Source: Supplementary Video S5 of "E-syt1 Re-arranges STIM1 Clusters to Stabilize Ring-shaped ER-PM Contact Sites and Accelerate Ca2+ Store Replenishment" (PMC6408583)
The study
The authors use live super-resolution microscopy of human HEK293 cells to study contact sites between the endoplasmic reticulum (ER) and the plasma membrane, and the roles of two ER proteins, STIM1 and E-syt1, when ER calcium stores are emptied and refilled.

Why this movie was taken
It is an example of tracking one contact site across treatments. The cell expresses STIM1-EGFP (left, "fire" colour scale) and SNAPf-E-syt1 labelled with a far-red dye (right, red). It is imaged by TIRF-SIM, which shows only structures close to the plasma membrane, at about 85-100 nm lateral resolution. Small markers and coloured lines on the left are tracking overlays; the meaning of the line colours is not stated. tBuBHQ, a blocker of the ER calcium pump, is applied in calcium-free solution at 1 min; the bath is later switched to calcium-containing solution (label "+Ca2+"). The clock runs from 00:00 to 09:01, read as min:s; frame spacing is not stated. Scale bar 0.5 µm.

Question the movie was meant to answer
How do the position, movement and shape of the tracked STIM1-labelled structure, and the E-syt1 signal near it, compare between conditions?

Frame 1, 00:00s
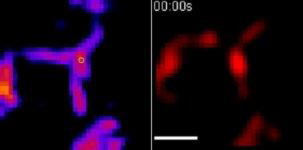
The thin cortical ER just beneath the plasma membrane of an HEK293 cell carries two proteins that can link it to that membrane. STIM1 spans the ER membrane and senses luminal calcium. From other work, when the store empties, STIM1 oligomerises, extends its cytosolic tail to plasma-membrane phosphoinositides and opens Orai1 channels, so calcium enters to refill the store. E-syt1 is anchored in the ER and reaches the plasma membrane through C2 domains when cytosolic calcium rises, tightening contacts (from about 22 to 15 nm in COS-7 cells, cited in PMC8995094) and transferring lipids. Blocking the ER pump with tBuBHQ lets calcium leak out without being recaptured, and calcium-free solution prevents entry. Restoring calcium then allows influx.

This is the baseline, with stores presumably full. STIM1 lies along slender ER tubules that branch at a three-way junction, where the tracked spot sits, rather than collecting into isolated compact puncta, as expected for largely inactive STIM1. Its visibility in TIRF means this ER is already near the plasma membrane, though not that it is tethered there. E-syt1 is concentrated in an elongated patch at or beside the tracked junction and follows parts of two branches. Its sparse stretches prove little, because this first E-syt1 image is shown with unusually hard contrast. One frame cannot yet show mobility.

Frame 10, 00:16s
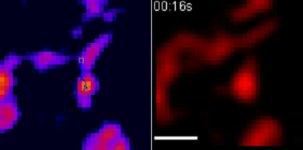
With the store still presumably full, the cortical ER is restless and the tracked STIM1 accumulation is not held in place. It shifts away from the three-way junction along the descending branch by about 0.2 µm within the first 3 s, reaches about 0.3 µm by 10 s, then only wavers. STIM1 also gathers there into a rounder spot that brightens relative to its neighbours, so the baseline already allows a compact concentration. Each image is scaled to its own brightest structure, so only such relative changes can be read here. The early jump could partly be the tracker picking a new peak as STIM1 redistributes, but the E-syt1 patch makes a similar shift and rounds up, which favours movement of a shared ER domain. The large neighbouring patch drifts about 0.13 µm the same way, so part of the motion belongs to the whole cortical ER or field.

Around it, STIM1 thins along the side branch and fades where the upper branch met its neighbour. E-syt1 still bridges the side-branch gap, so that tubule probably persists with little STIM1. Tubule sliding or cytoskeletal pulling probably drives the rest of the motion. This is the mobile pre-drug reference, not evidence of store-operated activation.

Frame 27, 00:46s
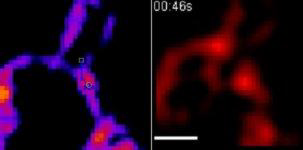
With stores still presumably full and no drug yet, the cortical ER remodels around a tracked domain that now barely moves. The STIM1 spot stays within roughly 0.05 µm for these 30 s, so my earlier "not held in place" fits only the first seconds.

STIM1 there loosens from a compact spot into a dimmer streak along its tubule, while a neighbouring STIM1-rich region stays bright, which favours redistribution over bleaching alone. E-syt1 remains concentrated beside it, so this site probably persists while STIM1 flows through it, perhaps as a basal contact.

The surrounding connections change more. STIM1's link to the original upper branch breaks up after about 26 s, and a parallel upper branch intermittently meets the side branch, clearly joined by 46 s. E-syt1 already traced that route by 21–26 s, suggesting STIM1 filled an existing tubule. Late on, both proteins bridge toward the lower ER patch, through tubule growth or ER settling closer to the membrane.

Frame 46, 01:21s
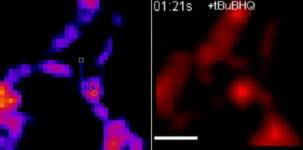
For the first 20 s or so of tBuBHQ, the cortical ER keeps remodelling much as before, with no clear store-depletion response. That fits the mechanism: with the pump blocked, the store falls only as fast as calcium leaks, and in other work STIM1 usually takes longer to oligomerise and trap at the plasma membrane.

The tracked STIM1 stretches along its tubule before the drug, is compact and bright by 01:03, then stays compact but dimmer relative to its neighbours. Because it also rounded up at baseline, this is not yet activation. It wavers, then slides about 0.1 µm down the descending branch after 01:10. The E-syt1 patch shifts partly the same way and the large neighbouring STIM1 patch moves by the same amount, so this looks like shared movement of the cortical ER or field and does not tell whether the site is anchored.

Its connections switch within seconds: a right-hand tubule joins it at 52–66 s and then separates, while the lower bridge opens and re-forms by 01:10, so the bridging I noted earlier was not lasting. E-syt1 remains concentrated there, holding just under a fifth of the E-syt1 seen in the field with no clear gain. Its absolute level cannot be read from individually scaled images, so a small recruitment by leaked calcium is not excluded.

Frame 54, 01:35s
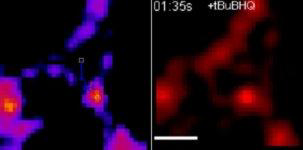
STIM1 is beginning to concentrate at the tracked site while thinning along the tubules that feed it, the first hint of a response some 20–35 s into pump block. The site's share of the STIM1 in view rises from about 13 to 18%, and its core brightens from about 01:26 and stays bright from 01:30 to 01:35, while the side branch breaks into faint beads. Early oligomers trapped near the plasma membrane as the store leaks would produce this, but the site was also bright at 01:03, so ordinary redistribution remains possible. The large neighbouring patch sets the display scale and so could not reveal a rise of its own.

The site wavers by roughly 0.05 µm but ends almost where it began, no stiller than during its quiet baseline stretch. The upper branch joins the side branch at 01:22, stays close or connected until 01:30, then loses its STIM1 link. E-syt1 still reaches toward that junction at 01:35, so the tubule itself may persist. At the site, E-syt1 elongates briefly, then becomes compact again without a clear gain relative to the rest of the field, so STIM1 concentrates here without matching E-syt1 recruitment.

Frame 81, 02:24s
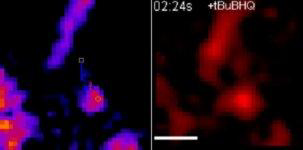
Around 85 s into pump block, STIM1 is separating into compact domains as the tubules between them lose it, as expected if a falling store is oligomerising STIM1 near the plasma membrane. By 01:44 the beads along the side branch and the lower bridge have largely gone, leaving the tracked STIM1 as an isolated, rounded punctum. It wanders only about 0.05 µm and barely moves from 02:07, so it looks more confined, though baseline had a similarly still period.

The punctum does not keep growing: its share of the STIM1 in view falls back to about 11–14%, so the gain I called a first hint was not lasting. The large neighbouring STIM1 patch instead develops several bright foci.

E-syt1 behaves differently. It weakens elsewhere, including beside the large patch, and the tracked site comes to hold about 27% of the E-syt1 in view by 02:15, up from about 20%. This is a relative gain; with each image scaled separately it could be recruitment here or loss elsewhere. E-syt1 sometimes reaches the upper tubule where STIM1 leaves a gap, so an ER connection probably survives. That tubule still swings and extends toward the old junction, so pump block has not frozen the ER.

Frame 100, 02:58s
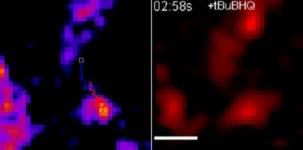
Nearly two minutes into pump block, the tracked site is gaining STIM1 but is not pinned. Its core brightens from 02:41 to 02:47, weakens from 02:49 to 02:56 while the upper tubule gains a STIM1 focus of its own, and by 02:58 is the brightest of this interval, within a larger punctum. Continued leak from the store and STIM1 oligomerisation would explain this, though the gain is recent. The brightest focus moves within the punctum, suggesting clusters still rearrange.

The punctum also creeps about 0.15 µm farther down the descending branch in small steps, so the confinement I suggested was temporary. The large neighbouring patch does not share this shift, while the site's E-syt1 peak does, favouring local movement of one ER domain over either field drift or STIM1 sliding alone.

The upper STIM1 tubule pinches, rejoins around its new focus and is fragmented by 02:58. E-syt1's bridge to it thins after 02:29 and is gone by 02:52, weakening the case for a surviving near-membrane connection there, although the tubule could have lifted deeper. E-syt1 at the site reshapes while holding roughly a quarter of the E-syt1 in view, and a focus beside the large patch comes, fades and returns.

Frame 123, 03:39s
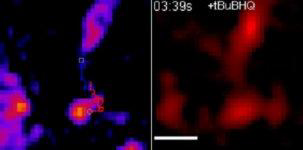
STIM1 is accumulating and rearranging inside the tracked domain after more than two and a half minutes of pump block, as expected of mobile clusters rather than a fixed anchor. The site now holds about a quarter of the STIM1 in view, nearly twice its share at 02:24, over a footprint of about 0.1 µm². At 02:59 it opens briefly into an arch, then fills again. Its bright focus fades on one side as a second lobe appears by 03:17, becoming brightest at 03:25. By 03:39 a compact core remains about 0.3 µm from the 02:58 focus, though the tracked position moves only about 0.15 µm, most of it in the last few seconds. E-syt1's peak wavers without making the full shift, so STIM1 is probably redistributing within a shared ER domain, not just riding with it.

The large STIM1 patch also shows a focus from 03:08 through 03:39, while its surroundings thin. Concentration at several sites strengthens the case for depletion-driven clustering.

The upper STIM1 tubule becomes a compact rod, sending only faint extensions toward the old junction. E-syt1 traces a forked tubule where STIM1 is sparse and nearly rejoins the site by 03:39, so the lost bridge I noted did not mean lasting disconnection. The site keeps just over a quarter of the E-syt1 in view, so E-syt1 stays but does not match the STIM1 gain.

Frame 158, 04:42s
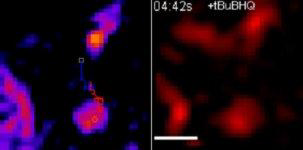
STIM1 is consolidating into separate domains by about 3 min 40 s of pump block, as expected if store depletion traps its oligomers near the plasma membrane. The tracked punctum broadens and rounds, and the short STIM1 extension beside it disappears by 04:42. It keeps about a quarter of the STIM1 in view, but its core flickers, bright at 04:01 and 04:17–04:20 and weaker afterward, so clusters probably spread through the domain rather than packing ever tighter. The domain drifts only about 0.1 µm, in small steps, and is slower than before but not immobile.

A new STIM1 focus builds at the near tip of the upper rod from 04:06 and is strongest at 04:31–04:42. The large patch's focus smears into a curved band by 04:42, so clusters still form and dissolve.

E-syt1 gathers at the tracked site while short branches link it to neighbouring tubules: about a third of the E-syt1 in view lies there around 04:00–04:15, the most so far, before its share falls back below a quarter as those links fade. It strengthens beside the large patch, yet its upper-tubule peak lies about 0.2 µm from the new STIM1 focus. STIM1 clustering therefore does not require matching local E-syt1 enrichment here.

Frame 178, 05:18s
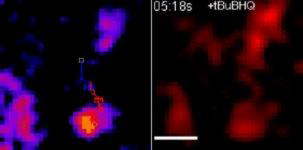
STIM1 packs more densely at the tracked site about 4 min into pump block, as expected if the emptying store keeps its oligomers trapped near the plasma membrane. The core brightens by 04:47 and stays bright through 05:18, the steadiest gain so far, so my view that clusters spread rather than pack tighter no longer fits this site. The tracked position shifts about 0.05 µm by 04:47, then only wavers, making the site better confined for now.

Clustering is not uniform. STIM1's focus at the upper rod's tip fades as the tracked core brightens, though nothing shows transfer between them. In the large patch, the curved band shifts between foci and gaps.

E-syt1 fluctuates at the tracked site without matching the STIM1 gain and ends weaker beside the large patch. It extends from the upper tubule after 04:55 and nearly reaches the site by 05:18 along a thin path with almost no STIM1. This probably marks an ER connection whose STIM1 has largely gone, either newly extended or settling closer to the membrane.

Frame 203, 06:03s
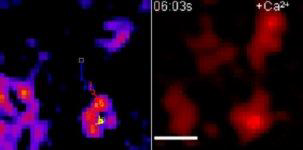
From the moment calcium returns, the contact site reorganises rather than dissolves: over about 40 s STIM1 comes to line its rim while E-syt1 concentrates in the middle. In the first image after the switch, at 05:20, E-syt1 at the site jumps from under a quarter to a third of all E-syt1 in view and becomes the brightest E-syt1 there. Entry through Orai1 raising cytosolic calcium beside the site and engaging E-syt1's C2 domains would act this fast; calcium itself was not imaged. In a companion recording E-syt1 likewise surges within seconds of calcium.

STIM1 opens a gap in that same image, but E-syt1 is at first densest over the STIM1 core about 0.2 µm away, so it does not simply push STIM1 aside. The gap closes at 05:29–05:34, reopens, and deepens into a hollow domain from 05:52 as the core dims. By 05:52–06:03 the E-syt1 peak lies in or beside the gap. In companion recordings a general ER-membrane marker and a luminal marker form the same rings around E-syt1, so probably the ER itself is reshaped, with a tight, lumen-poor centre.

The tracked position's roughly 0.1 µm shift into the gap largely reflects this reshaping. The upper STIM1 rod also hollows into a horseshoe, and the large patch shows clearer loops but had gaps before calcium. STIM1 has not dispersed, so stores are probably still low. E-syt1's thin path to the upper tubule breaks by 05:25 without lasting reconnection.

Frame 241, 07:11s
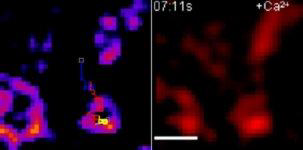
STIM1 keeps its contact site as a ring nearly two minutes after calcium's return, so it has rearranged rather than let go. The ring is split at 06:14, looks nearly closed by 06:21–06:28, opens again on one side around 06:43 and is closed at 06:48, while the tracked position wavers by only about 0.05 µm. The site keeps close to 30% of the STIM1 in view. The store probably remains low, especially if the pump is still blocked; in thapsigargin-treated HEK-293T cells the enlarged cortical ER also stays enlarged after calcium is readmitted (PMC8995094).

E-syt1 stays concentrated across the ring without a further rise. It still fills the STIM1 gap, where it averages about 80% of its local peak, but the peak itself wanders from the gap to the STIM1 rim at 06:48 and the gap's lower edge by 07:11. E-syt1 therefore occupies the middle without being confined to it.

The upper STIM1 horseshoe opens into two strands by 06:21 and breaks into puncta by 07:11, with E-syt1 largely between them, suggesting similar sorting. In the large patch, however, E-syt1 follows the STIM1 rim by 07:11, leaving the hole poor in both, perhaps an opening in the ER. E-syt1 repeatedly bridges the tracked site and upper tubule between 06:35 and 07:06, supporting an ER connection with little STIM1.

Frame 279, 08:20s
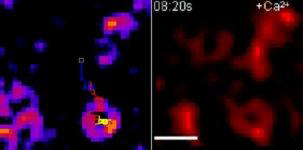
STIM1 still holds its contact site about three minutes after calcium's return, while E-syt1 thins there. The tracked STIM1 ring, roughly 0.4–0.5 µm across, stays hollow and becomes rounder. Its brightest rim segment changes, but the tracked position barely moves, so clusters rearrange within a confined domain. Without dispersal, nothing here shows that the store has refilled.

From about 07:33, the site's share of the E-syt1 in view falls from nearly 30% to about 20% and fluctuates. E-syt1 would let go of the plasma membrane if calcium near the site were falling, but calcium is not reported. What remains changes shape within seconds: a hole at 07:35, filled by 07:42, and rings at 08:09 and 08:20 whose hole nearly matches STIM1's, with an arc between. STIM1's ring therefore does not need an E-syt1-filled middle to persist. Because a luminal marker and a general ER-membrane marker also form rings in companion recordings, the hollow probably reflects the ER's own shape, through a thin centre, an opening or membrane lifted from the surface, rather than STIM1 sorting alone.

E-syt1 again bridges to the upper tubule at 07:31–07:35, without STIM1, and separates by 07:46. There, STIM1 strands rejoin, then split into a compact cluster and a small hook beside E-syt1. In the large patch, a STIM1 focus flares and fades repeatedly while E-syt1 contracts into a compact rod.

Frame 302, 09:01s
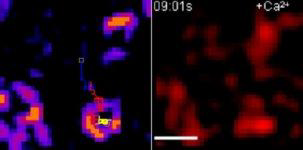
STIM1 still holds its ring-shaped contact site about three and a half minutes after calcium's return, while E-syt1 rearranges around it within seconds. The STIM1 ring stays hollow and its centre moves by hardly 0.01 µm. Its lower rim ends brighter than the rest, so nothing shows STIM1 letting go or the store refilling.

E-syt1 forms an arc by 08:27, fills in with a bright peak at 08:41, becomes a two-armed fork at 08:54, closes for a moment into a ring at 08:56 and ends as a dense band along the lower rim. Because E-syt1 crosses the centre while STIM1's hole persists, some ER membrane probably lies there at least part of the time, thin or poor in STIM1, which argues against a permanent opening. The site holds only about a fifth to a quarter of the E-syt1 in view, and such weak signal makes its finest shapes uncertain.

E-syt1 bridges to the upper tubule at 08:52–08:54, again without STIM1, then separates. At that tubule, STIM1 strengthens in one cluster from 08:34. Overall, STIM1 was mobile at baseline, crept while clustering under pump block, and ended confined; E-syt1 kept changing shape around it.

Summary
STIM1 senses calcium inside the ER; from other work, emptying makes it cluster and bind the plasma membrane, opening Orai1. E-syt1 tethers the same membranes as cytosolic calcium rises. At baseline (00:00–01:00), STIM1 lined slender, restless cortical ER tubules, and the tracked accumulation moved about 0.3 µm within 10 s, then nearly stopped. During pump block (from 01:00), little changed for about 20 s. STIM1 then thinned along the tubules, leaving an isolated punctum by 01:44. From about 02:40 the punctum grew: its share of the STIM1 in view rose from about 14% to 25% by 03:20 and 33% by 05:00, and its footprint roughly doubled to 0.12 µm². This fits depletion-driven trapping, though neither store nor cytosolic calcium was measured. In the first image after calcium returned (05:20), E-syt1 surged at the site and STIM1 opened a gap, which closed briefly and became a lasting hollow from 05:52. The STIM1 ring persisted, nearly still, until 09:01, while E-syt1 thinned there after about 07:33. STIM1 did not disperse, so refilling was not evident. Each image is scaled to its own brightest structure, so intensities are known only relative to the rest of the field.

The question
Largely, for one site. At baseline STIM1 was a tubular accumulation that jumped, then wavered within about 0.07 µm, roughly 0.02 µm per image (00:10–01:00). Under tBuBHQ it became a compact punctum that still took steps of that size and crept about 0.5 µm overall, 0.3 µm of it after 01:44, with internal clusters shifting. The movement before about 01:20 was partly shared by a neighbouring patch, so it may be cell or field drift; most later creep was not shared. After calcium the site became a ring about 0.4–0.5 µm across, steps fell to about 0.006 µm per image, and from 06:03 it stayed within about 0.05 µm of its mean position. The initial shift into the gap largely reflects reshaping. E-syt1 stayed at or beside the site throughout. Its share there rose from about 20% to 33% by 04:00–04:15 under tBuBHQ, fell to 23%, jumped to 33% at 05:20, held near 30%, then dropped to about 21% after 07:33. It filled the gap at 06:03, formed a ring at 08:20 and was a band along the lower rim at 09:01. This is one site without a time control, so ageing could contribute.

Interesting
1. STIM1's ring outlasts the E-syt1 surge: E-syt1 fills the centre at 06:03 and 08:41 but leaves a matching hole at 08:20. In companion recordings, a luminal marker and a general ER-membrane marker form rings around E-syt1 too, so the ER itself probably becomes thin or lumen-poor in the middle, rather than STIM1 alone being sorted. Confidence in the ring is high, in its structure moderate, in E-syt1 as its cause low, because the first gap opened about 0.2 µm from the E-syt1 peak. Test with correlative electron tomography, with and without E-syt1.

2. E-syt1 bridges the site and upper tubule where STIM1 is nearly absent (06:35–07:06 on and off, 07:31–07:35, 08:52–08:54). STIM1 may drain from ER connections that persist. Moderate confidence, because the signal is weak. Test by photobleaching a luminal marker and watching recovery through the bridge.

3. The site reshapes within one image, under 2 s, of the calcium label without STIM1 dispersing, and then becomes far stiller. Calcium entry may remodel and anchor contacts before any refilling. High confidence in the timing, low in causation: gaps elsewhere preceded calcium, several structures changed in the same image, and the solution switch itself could disturb focus. Test with Orai1 block, ER calcium imaging and a calcium-free solution switch as control.

